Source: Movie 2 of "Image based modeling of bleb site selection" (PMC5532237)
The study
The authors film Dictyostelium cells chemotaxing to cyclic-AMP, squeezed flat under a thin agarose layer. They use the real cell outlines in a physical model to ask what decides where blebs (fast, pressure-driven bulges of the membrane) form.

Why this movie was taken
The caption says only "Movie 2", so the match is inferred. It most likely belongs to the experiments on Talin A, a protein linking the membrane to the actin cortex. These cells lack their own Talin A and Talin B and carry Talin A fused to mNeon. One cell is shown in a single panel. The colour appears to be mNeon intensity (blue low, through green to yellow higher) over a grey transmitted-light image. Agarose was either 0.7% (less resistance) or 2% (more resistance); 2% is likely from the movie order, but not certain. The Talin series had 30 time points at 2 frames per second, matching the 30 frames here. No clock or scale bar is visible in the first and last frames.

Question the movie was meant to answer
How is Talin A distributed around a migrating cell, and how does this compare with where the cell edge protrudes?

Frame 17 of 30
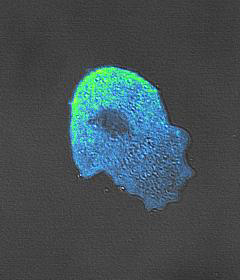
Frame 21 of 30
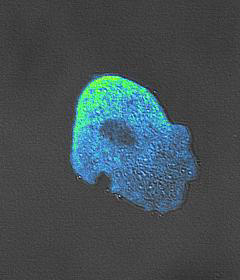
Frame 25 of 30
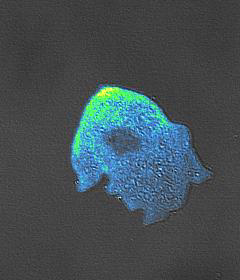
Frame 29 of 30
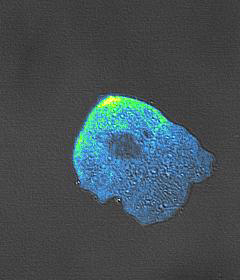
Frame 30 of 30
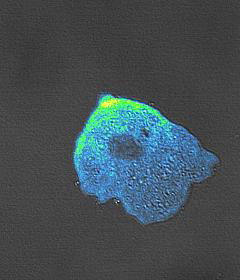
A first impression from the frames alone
A nub emerges at the most Talin A-rich part of the rear. Seen: in the final frame a nub with weaker Talin A lies outside the bright peak, and one face moves outward while neighbouring rear edge retracts. Inference: if this is a bleb, the membrane has detached where linker is highest, leaving the Talin A cortex beneath, which contradicts a simple rule that high Talin A prevents detachment. High local contraction could overcome the linker. A lagging attachment or early retraction fibre is an alternative, and the movie ends before growth or retraction can be followed.

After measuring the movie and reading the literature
A bulge pops out at a linker-rich rear
In one cell, in the last half-second of the movie, a small bulge pushes outward from the part of the crawling cell's rear rich in Talin A, a protein thought to hold the membrane down, while the bright Talin A band stays behind it; whether the membrane has truly come loose is untested.

What cannot be tested comes first. The movie ends on the frame where the nub appears, with no membrane dye, actin or myosin channel. Detachment and its cause are therefore inferred, from one event in one cell.

Dictyostelium cells squeezed under stiff agarose move by blebs, bulges formed when membrane peels off the actin cortex. The paper argues that Talin A, a membrane-cortex linker enriched at the rear, helps keep blebs at the front, and says blebs do not nucleate where Talin A is highest. Movie 2 is its leftmost 2% agarose cell in Fig. 4b1, at 2 frames per second.

The nub is real. The rear edge retracts about 2 px per frame. In the last interval a stretch of the rear corner instead moves 2-2.5 px outward while the edge beside it retracts; no other step in 29 does so in that sector. Background shift is at most 0.2 px and the frame is not spliced. It is roughly 2 um wide and 0.7 um high. The bright Talin band lies inside it and keeps moving inward. The nub's signal is near that of rear cytosol, below the bright band.

This looks like a bleb over an old cortex, about 65% likely. A thread stuck to the substrate would not move outward, but the nub's tip is level with the earlier rear edge, so lag may contribute. Dim membrane coming into view is not excluded. Four measurements temper the claim: the nub holds much more signal than a front bulge; the neighbouring left rim is nearly as weak; the corner's rim signal was already falling one frame earlier; and the local Talin rank is the 82nd percentile, not the top.

Movie 1, the only other movie, shows no nub, but its cap is saturated and touches a neighbour. Fig. SI 5b2, a second 2% cell, shows weakly labelled material outside the traced rear outline and then a rear lobe, unmarked by the authors. Two stills suggest recurrence but do not establish it.

The paper's correlation stands. Rear blebs are already known, at a low rate in control cells under agar and often without formin A where myosin II is highest (PMC4598863). These cells also lack Talin B and carry only tagged Talin A, so incomplete rescue is possible. What I did not find in print is a rear bleb seen against local Talin A with a bright band left behind. The decisive check is the authors' deposited time series, if it runs past frame 30, and a recount of rear events in the 2% Talin cells.

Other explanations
(1) Retraction fibre or lagging attachment (about 17%). For: thin spikes occur on this cell (frames 1-3 near (115,28); left edge frames 13-19), and the nub tip lies level with the extreme rear edge of frames 28-29 (y about 92), so part of the nub is simply edge that stopped retracting. Against: a pinned point cannot move 2-2.5 px outward in the stage frame; the nub is about 12 px wide. (2) Dim or out-of-plane membrane already outside the section, coming into view (about 10%). For: a faint blue halo borders the rear before frame 30, and Fig. SI 5b2 also shows dim material outside the outline; halo width was not measured against other edges. Against: grainy transmitted-light texture and a shifted edge appear with the nub, weak because of compression blocks. (3) Actin-driven protrusion (about 6%): no actin channel to test; full appearance within 0.5 s at the rear speaks against it. (4) Image artefact (about 2%): shift 0.2 px or less, ordinary frame difference, only large outward step. Within the bleb reading, the cause is open: cells lack Talin B and carry only tagged Talin A, and talA/B-null cells bleb at sides and rear (Fig. SI 6 legend), so incomplete rescue competes with high contraction.

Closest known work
Nearest: PMC4598863 (opened): Dictyostelium under agar; GFP-myosin II control cells make rear blebs at 0.07 +/- 0.07 per s (17-23 cells per group), 5.66 +/- 4.66 um2 (n=31 blebs); forA-null 0.91 per s, with blebs where myosin II is highest. Same: rear blebs in confined cells that keep formin A. Differs: myosin II label, no Talin; this nub is about 1 um2. Left as new: one possible rear bleb seen directly against local Talin A signal. PMC5532237 (source, opened): Talin A high at rear, blebs not at Talin maxima, rear and side blebs in talA/B-null cells. PMC6449030 (opened): talin A co-localises with myosin II at the rear and with stretched actin; no rear blebs in the passages read. PMC12699424 (opened, abstract text only): talA-null cells make fewer, smaller blebs, so Talin A does not simply suppress blebs. PMC9037949 (opened, passages): anterior myosin II clusters and cortex rupture.

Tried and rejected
Colour-mask outward-step search in Movie 1 gave Talin-rich hits, mostly along the cap and tail sides; with the green mask only 2-2.8 px rear-left flank drift remained, and no nub was seen by eye: taken as colour bleed or flank drift. Green-mask search in the main movie filled with false hits around the dark nucleus; (103,96) at frame 30 is the only hit on this rear corner. Static debris tracking failed and was replaced by background phase correlation. Positive control: the colour-mask method found front bulges of up to 10.8 px per frame. The first reader's 'contradicts a simple rule' is kept only in the narrow sense of 'not an absolute bar'; the paper's rule is a rank correlation (-0.80 at 2%). Not measured: the halo width outside the rear edge before frame 30.

